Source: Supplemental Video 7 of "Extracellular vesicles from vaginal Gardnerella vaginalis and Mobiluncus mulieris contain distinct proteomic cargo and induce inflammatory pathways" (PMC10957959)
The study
The authors isolate extracellular vesicles (bEVs) from cultures of three vaginal bacteria, Lactobacillus crispatus, Gardnerella vaginalis and Mobiluncus mulieris, and test how human cervical and vaginal epithelial cells and immune cells respond to them.

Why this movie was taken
It is one of a set of live confocal recordings pairing each bEV type, or a culture-medium control, with each epithelial cell line. Here M. mulieris bEVs (red, labelled with rhodamine B isothiocyanate) were added to living human endocervical cells (End1/E6E7; green, Cytopainter stain) on a gelatin-coated glass-bottom dish, at 10^9 bEVs per sample (2 x 10^5 cells plated). Single view, both colours merged. The stated period is 30 min to 1 h after adding bEVs, one image per minute; the file has 46 frames, more than this implies, so exact frame times are unsure. No clock or scale bar is visible in the first and last frames.

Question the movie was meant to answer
Where is the red bEV signal relative to the green cells, and does this, or the cells themselves, change during the recording?

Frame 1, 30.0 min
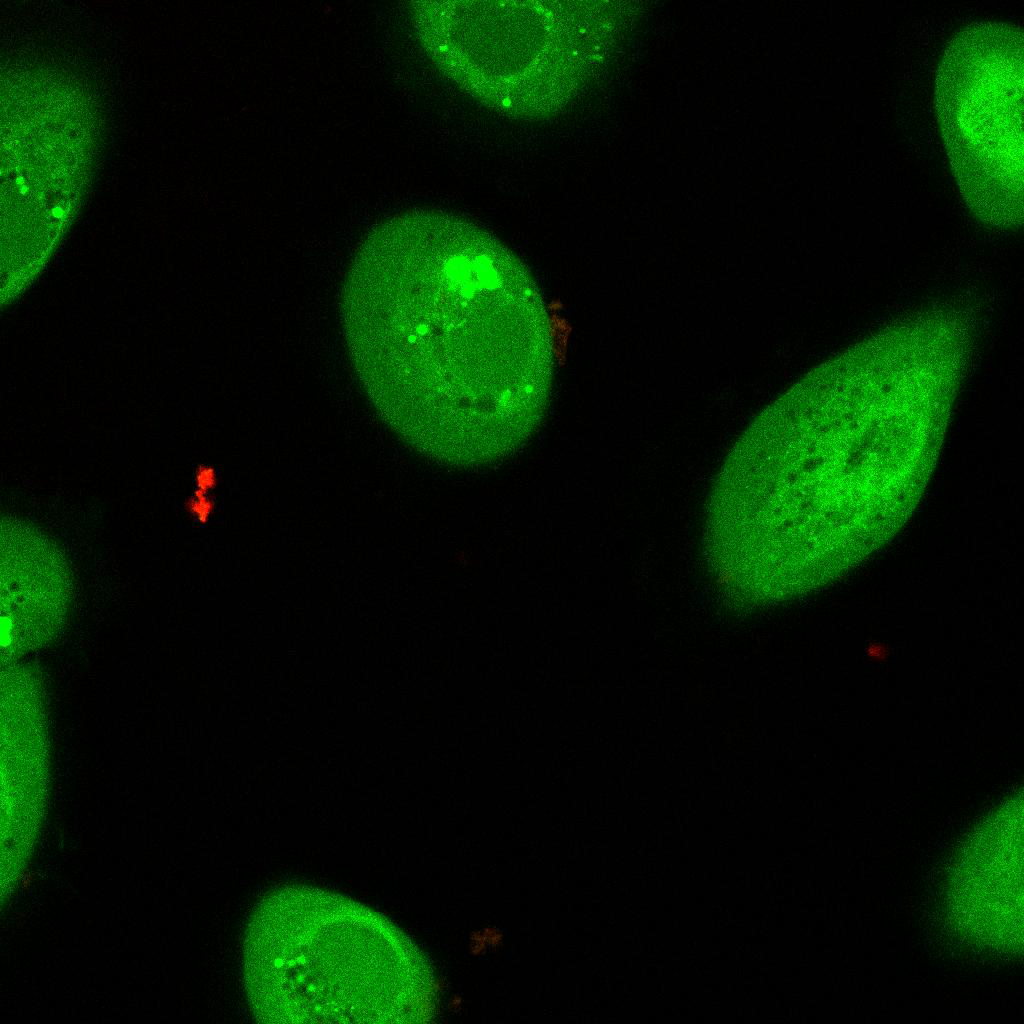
Endocervical epithelial cells line the cervical canal, where they form a barrier and sense microbes. Mobiluncus mulieris, an anaerobe associated with bacterial vaginosis, sheds membrane vesicles that can carry bacterial proteins and lipids to such cells without the bacterium itself. In other systems, host cells bind bEVs, detect them with surface receptors such as Toll-like receptors, or take them up by endocytosis; labelled E. coli vesicles were found inside HeLa cells after 10 minutes (PMC5724897). The movie asks whether these bEVs stay outside, attach or enter, and whether the cells react.

At the start, the cells are sparse, with no continuous epithelium. They have smooth, intact outlines, and one is spindle-shaped. Cytopainter fills the cytoplasm, leaves several nuclei dimmer, and concentrates in perinuclear granules, probably dye-accumulating vesicles; small dark spots may be vacuoles or lipid droplets.

The rhodamine signal lies mostly outside the cells. Its brightest clump sits on the cell-free substrate, while a fainter one abuts the central cell, possibly attached. Single bEVs are too small to resolve, so these are probably vesicle aggregates; the medium-control recording of the same cell line has almost no such extracellular objects, which argues against plain medium, free dye or ordinary cell debris. The fainter clumps also carry Cytopainter-channel signal, perhaps from adhering cell material. No distinct intracellular bEV signal is visible: the faint rhodamine-channel haze inside cells follows Cytopainter brightness as it does in the control, so it is probably bleed-through.

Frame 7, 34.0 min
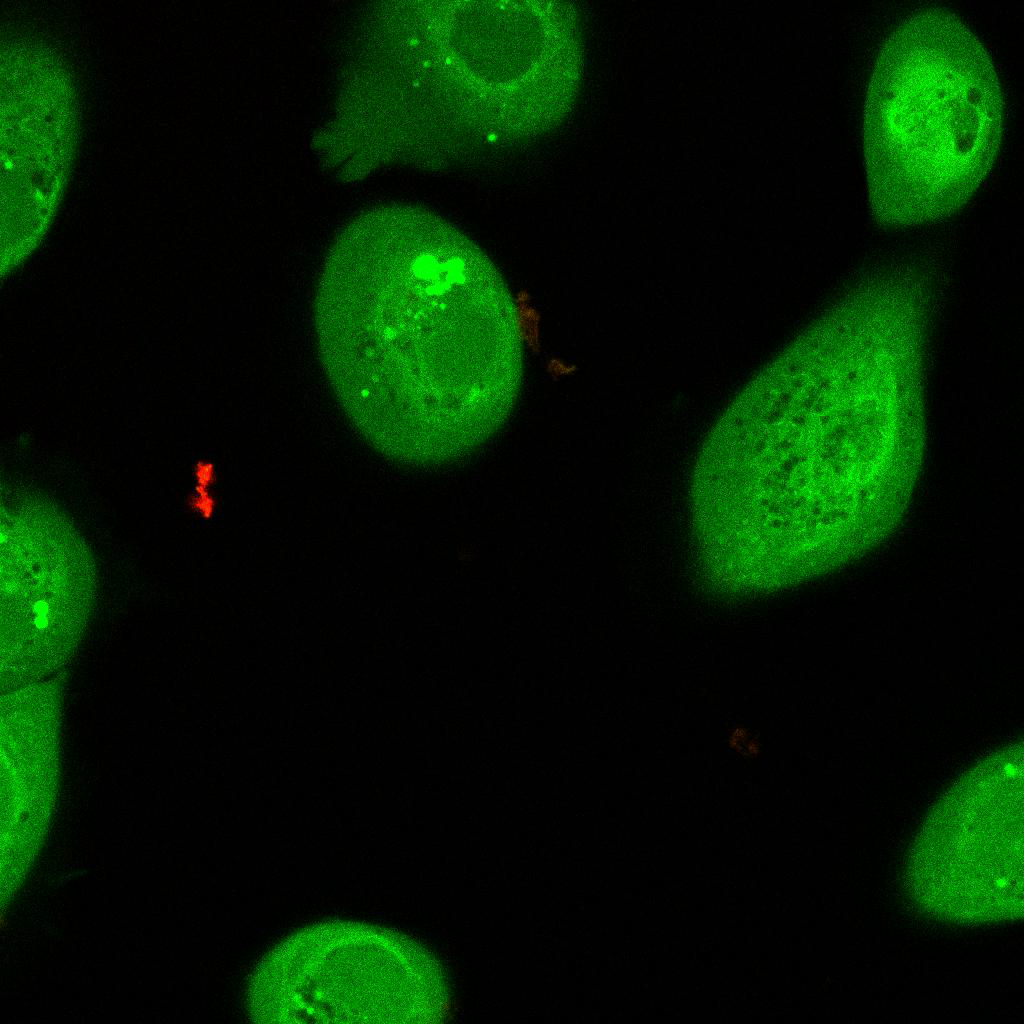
The endocervical cells are alive and motile, and they shift in different directions while the brightest rhodamine clump stays in place, so this is not stage drift. The upper cell pushes out a broad, thin apron toward the central cell. Faint edge fragments appear first, then a fingered fringe that joins the cell body. This is probably an actin-driven lamellipodium, although part of it may have risen into the confocal plane. Such protrusion needs no bEVs: in the medium-control recording the same cell line also crawls and waves thin ruffles at its edges.

The bEV aggregates now separate by behaviour. The brightest is held on the gelatin, while two others wander through cell-free space, one leaving the view, as loose material would. The clump beside the central cell travels with it as the cell moves, which strengthens the case for attachment, and a second fragment lies nearby at the end. No rhodamine is evident inside cells. The spindle cell's dark vacuole-like spots look sharper, perhaps only from a focus change.

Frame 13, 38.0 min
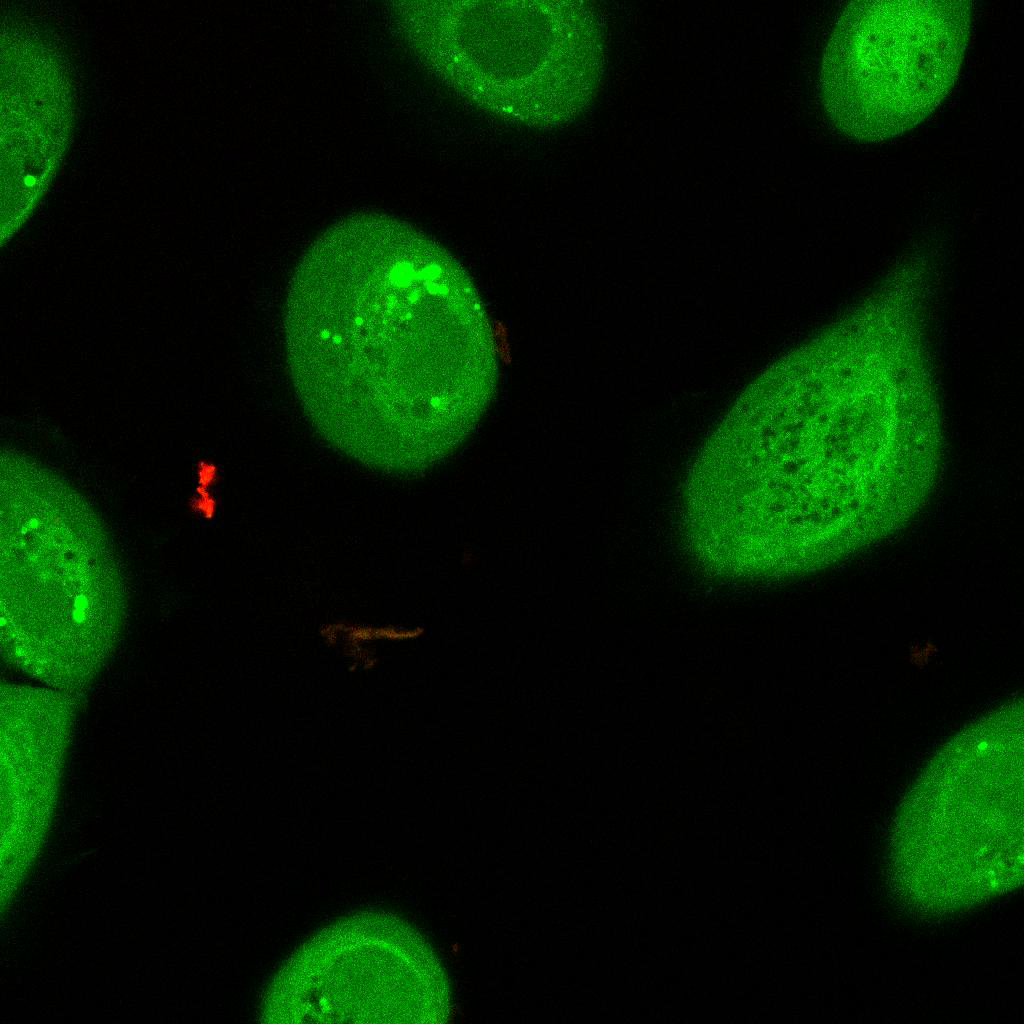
The endocervical cells keep migrating independently, and one neighbouring pair separates. The cell above the spindle cell moves away and its pointed rear rounds up, while the spindle cell's near end thins into a tapered tail reaching toward it. The tail may still be anchored to the substrate or to an out-of-plane contact.

The upper cell's apron fades over about two minutes, its outer edge lingering last as a fragment. Because it also appeared edge first, the earlier protrusion was more likely a ruffling lamella passing through the confocal plane than steady spreading. Ruffling is normal in motile cells.

The central cell again carries its bEV clump as it moves, supporting attachment, but the fragment beside it drifts off past other cells, so that one was loose. Another aggregate drifts in a broadly similar direction, probably with medium flow, and an elongated one newly enters the plane. The brightest stays fixed. The central cell's Cytopainter granules redistribute, probably vesicle traffic, yet no rhodamine is evident inside any cell.

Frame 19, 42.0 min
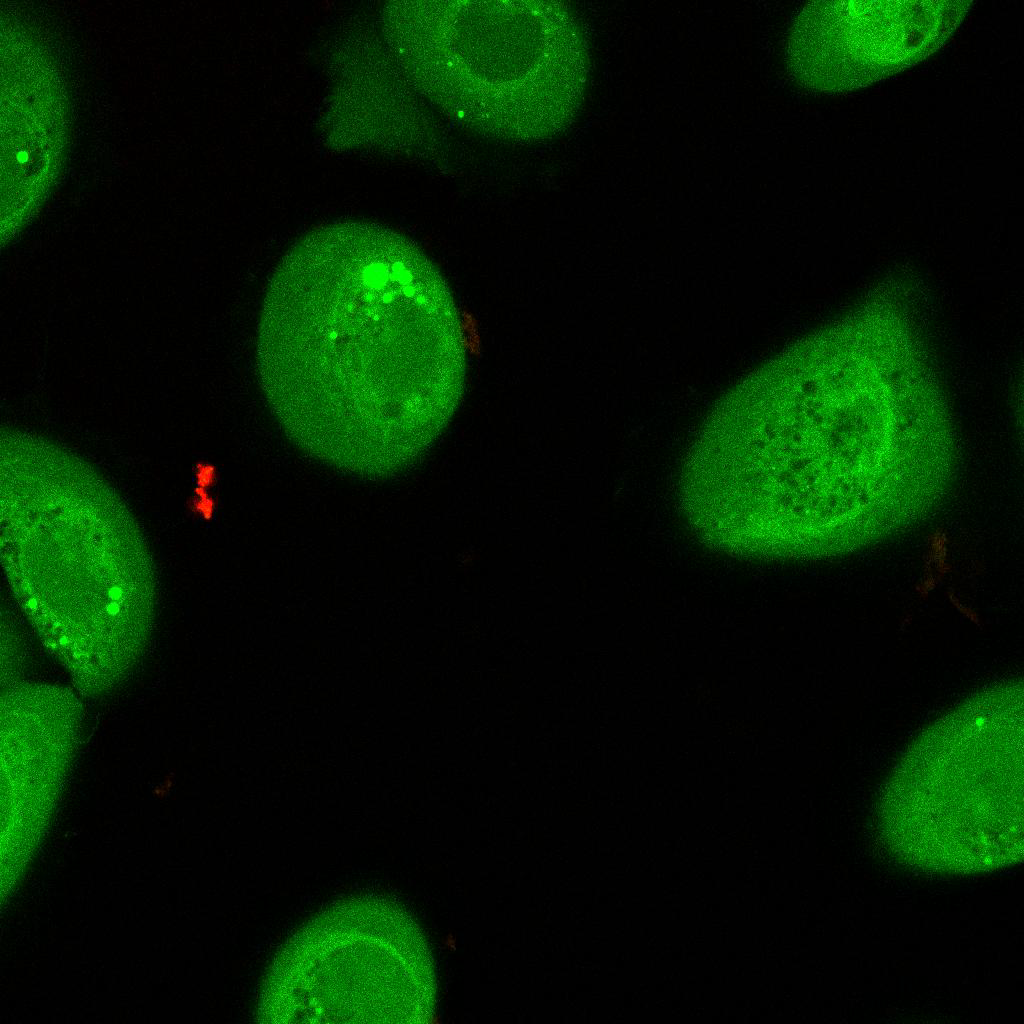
The spindle cell draws in its long tail over the last couple of minutes, leaving a short, blunt point while its body broadens. This fits a stretched rear losing its anchorage, followed by actomyosin contraction, although focus could exaggerate the loss. The cell it trailed toward moves farther off.

The upper cell's apron returns, again as edge fragments that fill into a fingered sheet. A second cycle makes repeated ruffling through the focal plane more likely than a single response to bEVs. The left cell advances toward the fixed clump but does not reach it, as the gap with its lower neighbour widens and their contact narrows.

The central cell still tows its bEV clump, now on its trailing side. Other aggregates, including a bright one beneath this cell, appear for single frames, so they are loose in the medium. One now lies near the spindle cell, with attachment unproven. Two peripheral Cytopainter granules in the central cell leave view, perhaps moving inward or out of plane. Uptake is still not evident.

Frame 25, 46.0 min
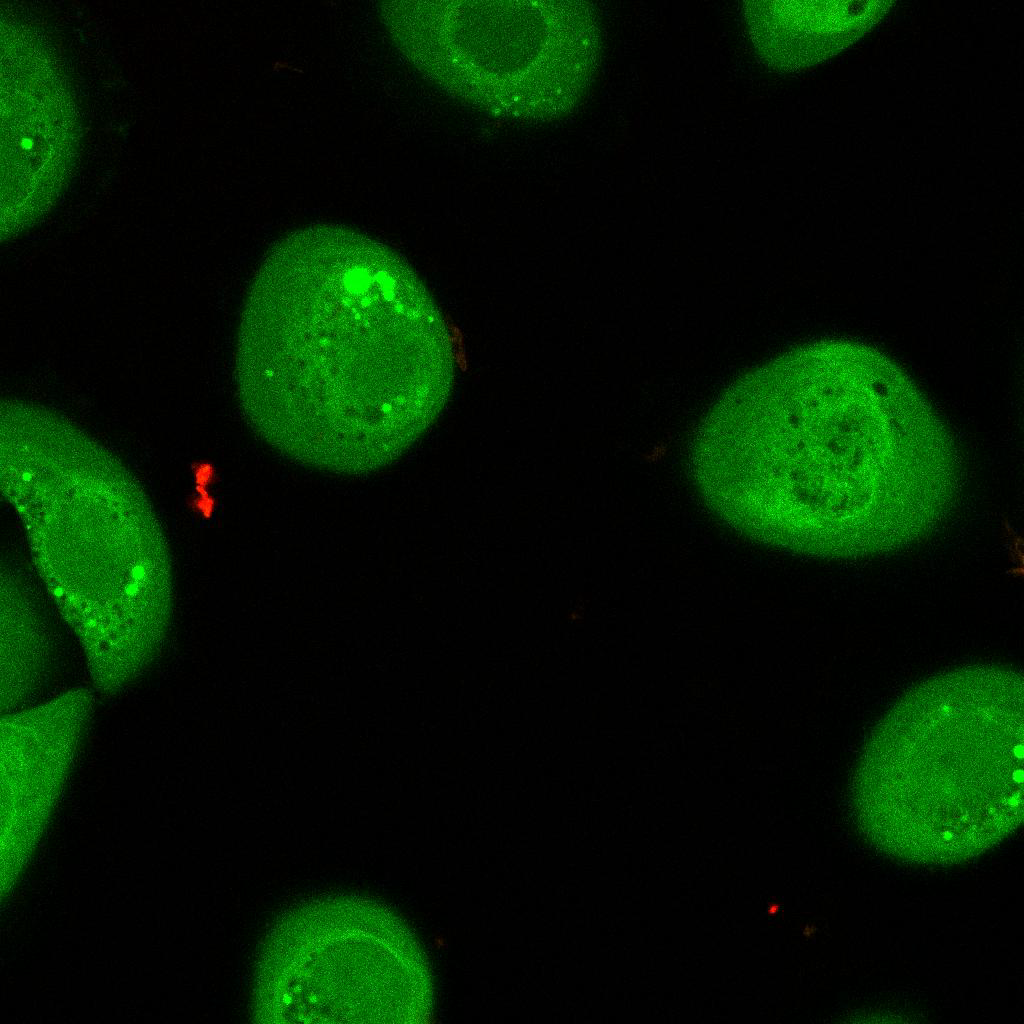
The spindle cell finishes absorbing its tail. Its remaining point shortens and rounds off over about two minutes, then the outline holds as a smooth dome while the opposite end barely shifts. This fits rear release and contraction rather than forward movement. Its dark vacuole-like spots become fewer and some look larger, perhaps by fusion, though a change in focal plane is as likely.

The upper cell's apron fades again over a similar time, supporting cyclic ruffling. The left cell keeps advancing and narrows the gap to the gelatin-held bEV clump without touching it, while the space between it and its neighbours opens further.

The central cell still carries its clump at its trailing edge, now a thinner strip, so surface attachment remains the best reading. The aggregate near the spindle cell is soon gone, so it was not attached. Another fragment appears to drift across cell-free space, and bright ones appear for single frames. Cytopainter granules keep shifting, but no rhodamine persists inside any cell.

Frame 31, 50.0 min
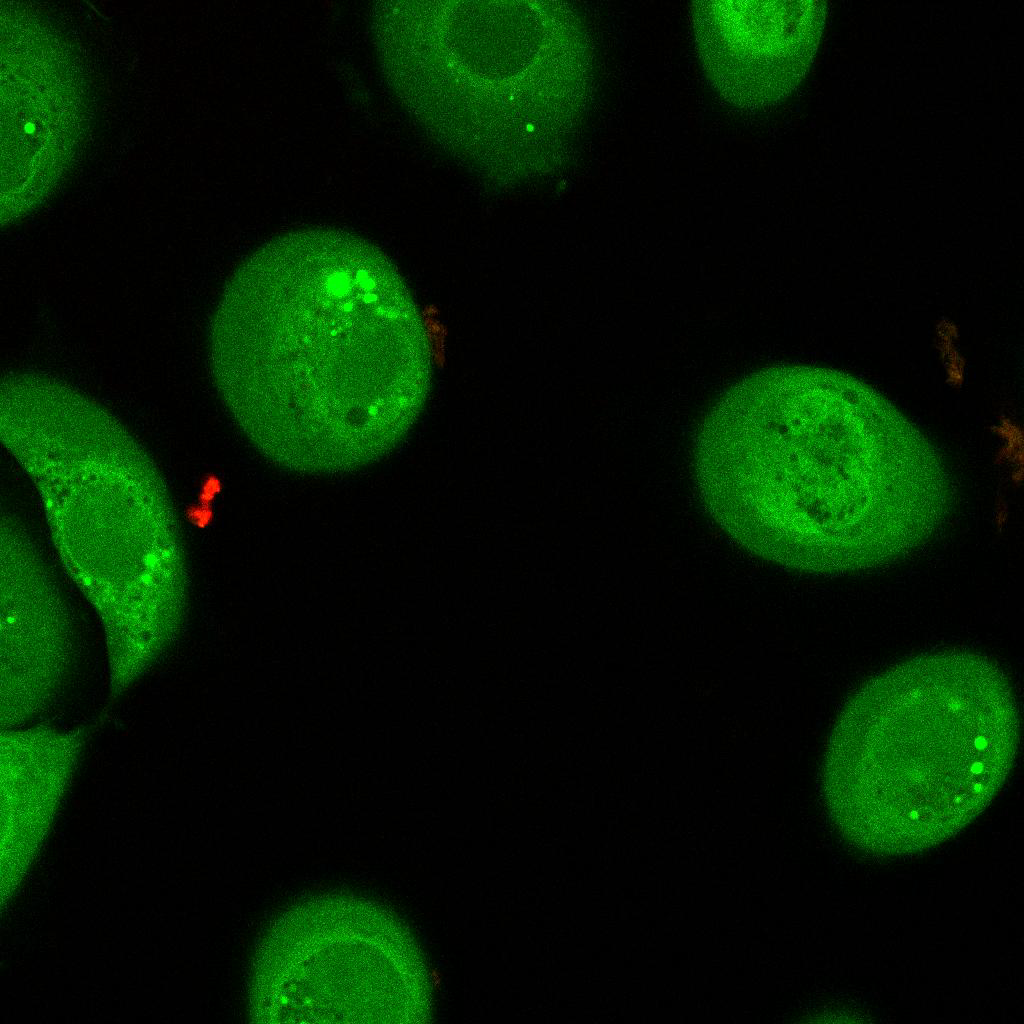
The left endocervical cell closes on the gelatin-held bEV clump. Its front keeps narrowing the gap, and around 48.7 min the clump tilts abruptly, its near end swinging to within a narrow gap of the in-focus cell edge, then turns partly back while staying beside it. The whole clump also comes to rest about a quarter of its length from where it lay, so its hold on the gelatin is already loosening. A thin lamella below the focal plane probably nudged or tugged it, though medium flow could also move it. Being this close is not yet uptake. The narrow junction between this cell and its lower neighbour thins to a fine strand.

The upper cell's apron returns a third time, again edge fragments first, then a filled lobe, supporting cyclic ruffling. The central cell still tows its clump, and a larger dark vacuole emerges beside its nucleus over about two minutes, by fusion or by entering focus. The spindle cell settles into a smooth oval. An aggregate lingering beside it leaves, while others appear on its far side. No rhodamine is evident inside any cell.

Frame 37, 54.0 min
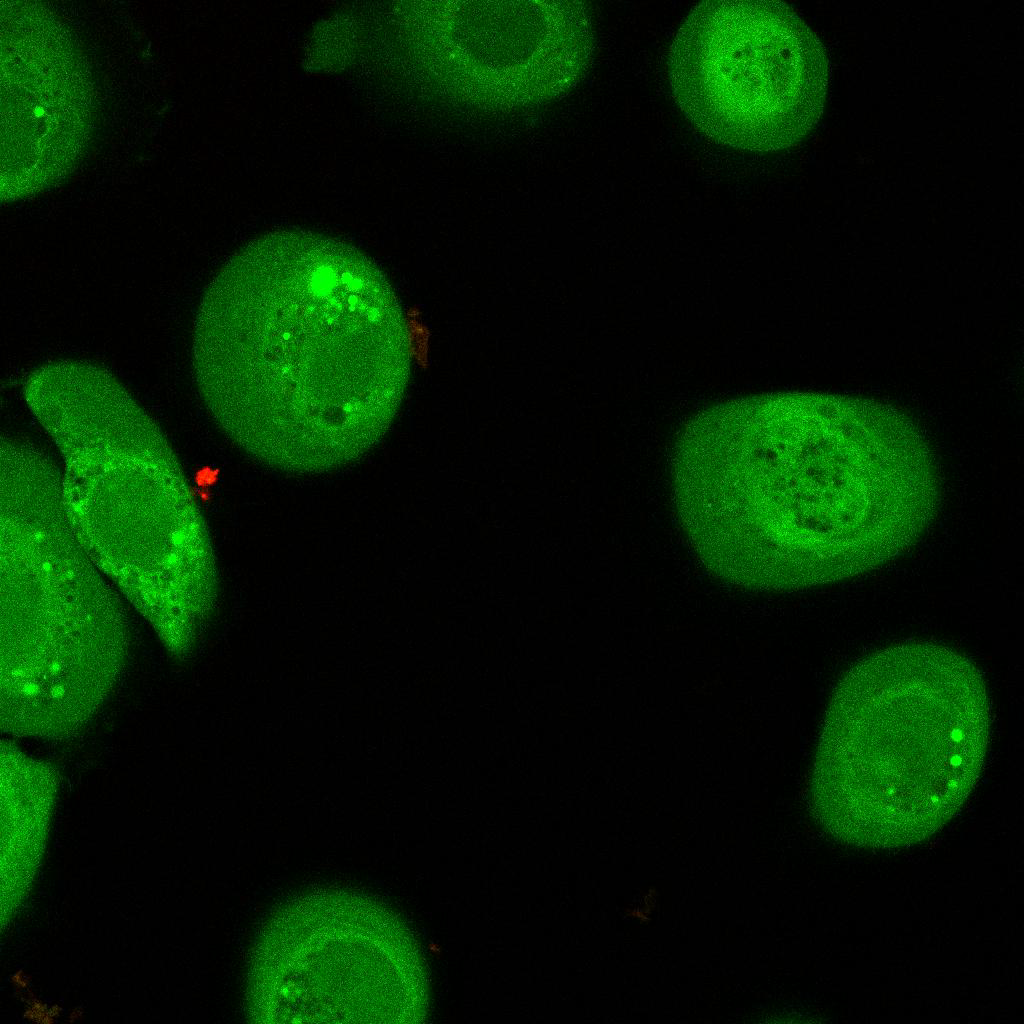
The left endocervical cell presses against the gelatin-held bEV clump, and the clump's near lobe shrinks. From about 52 min the cell edge advances over the lobe's former position, and the lobe dwindles to specks while the far lobe stays bright and nearly fixed. The cell has probably tipped the near lobe out of plane or slid over it; early engulfment is possible, but no rhodamine is evident inside the cell, so uptake remains unproven.

This cell also loses its thin strand to the lower neighbour, leaving a free pointed end, while its opposite end enters view as a rounded tip. Another neighbour moves in behind it and narrows the gap, as expected of motile cells not yet sealed into an epithelium.

The upper cell loses its apron on the side facing the central cell and extends a lobe sideways, so its protrusion is shifting direction as well as cycling. The central cell still tows its clump, supporting attachment, whereas the aggregates beside the spindle cell vanish by 52 min, so those were loose.

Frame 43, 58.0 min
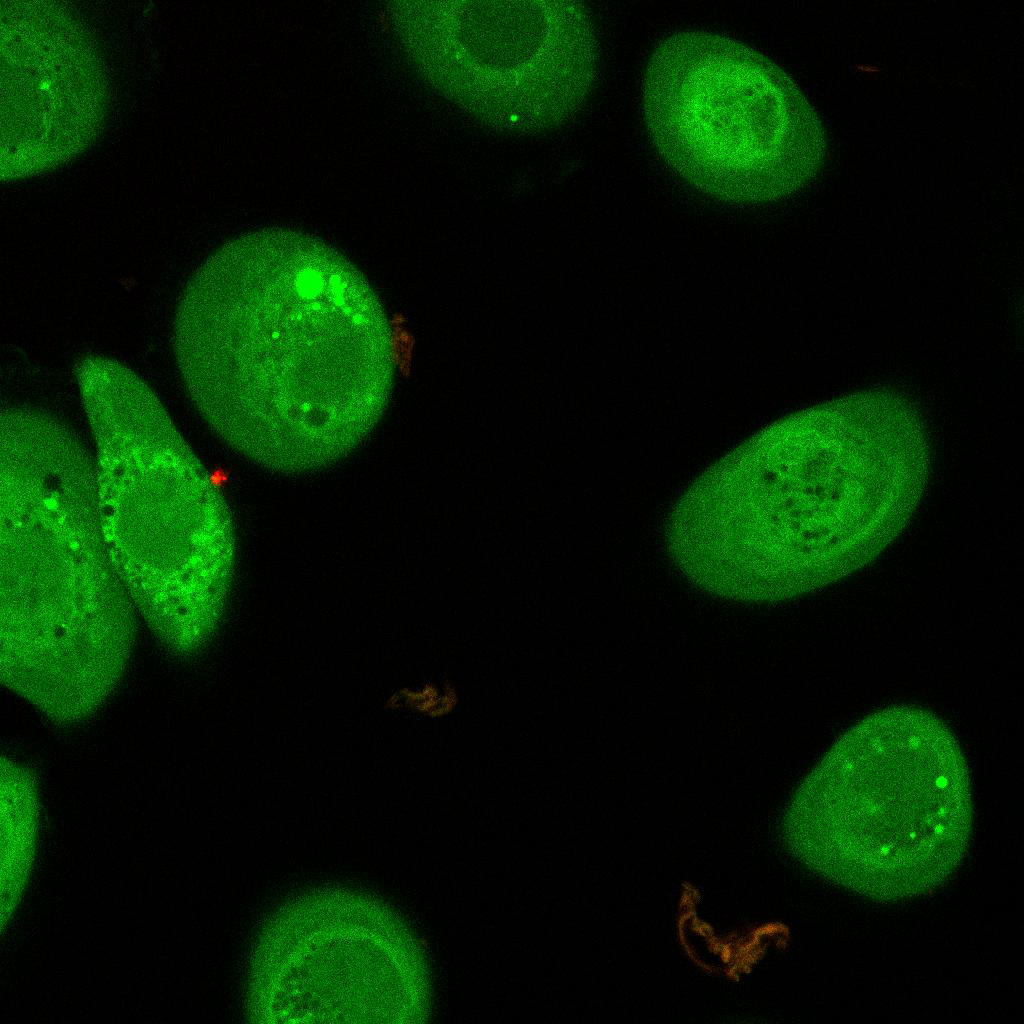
The left endocervical cell now carries the bright bEV clump at its edge. As the cell advances toward the central cell, the clump shifts a short way in the same direction and ends up touching the cell margin, so the adhesion to gelatin has probably loosened or it now sticks to the membrane. It also keeps shrinking, which could mean tilting, shedding or being drawn beneath the cell. No rhodamine appears deeper inside, so entry is unproven. The cell's upper end narrows and swings forward like a retracting rear, while its neighbour follows closely.

The central cell still tows its own clump. Long, curled aggregates drift and change shape between frames, as loose, tumbling material would.

The former spindle cell tapers again along an oblique axis, and the cell below it migrates away, becoming wedge-shaped as granules appear around more of its nucleus. The upper cell's side lobe fades by about 55.3 min. The cells remain motile and intact, with no visible sign of injury.

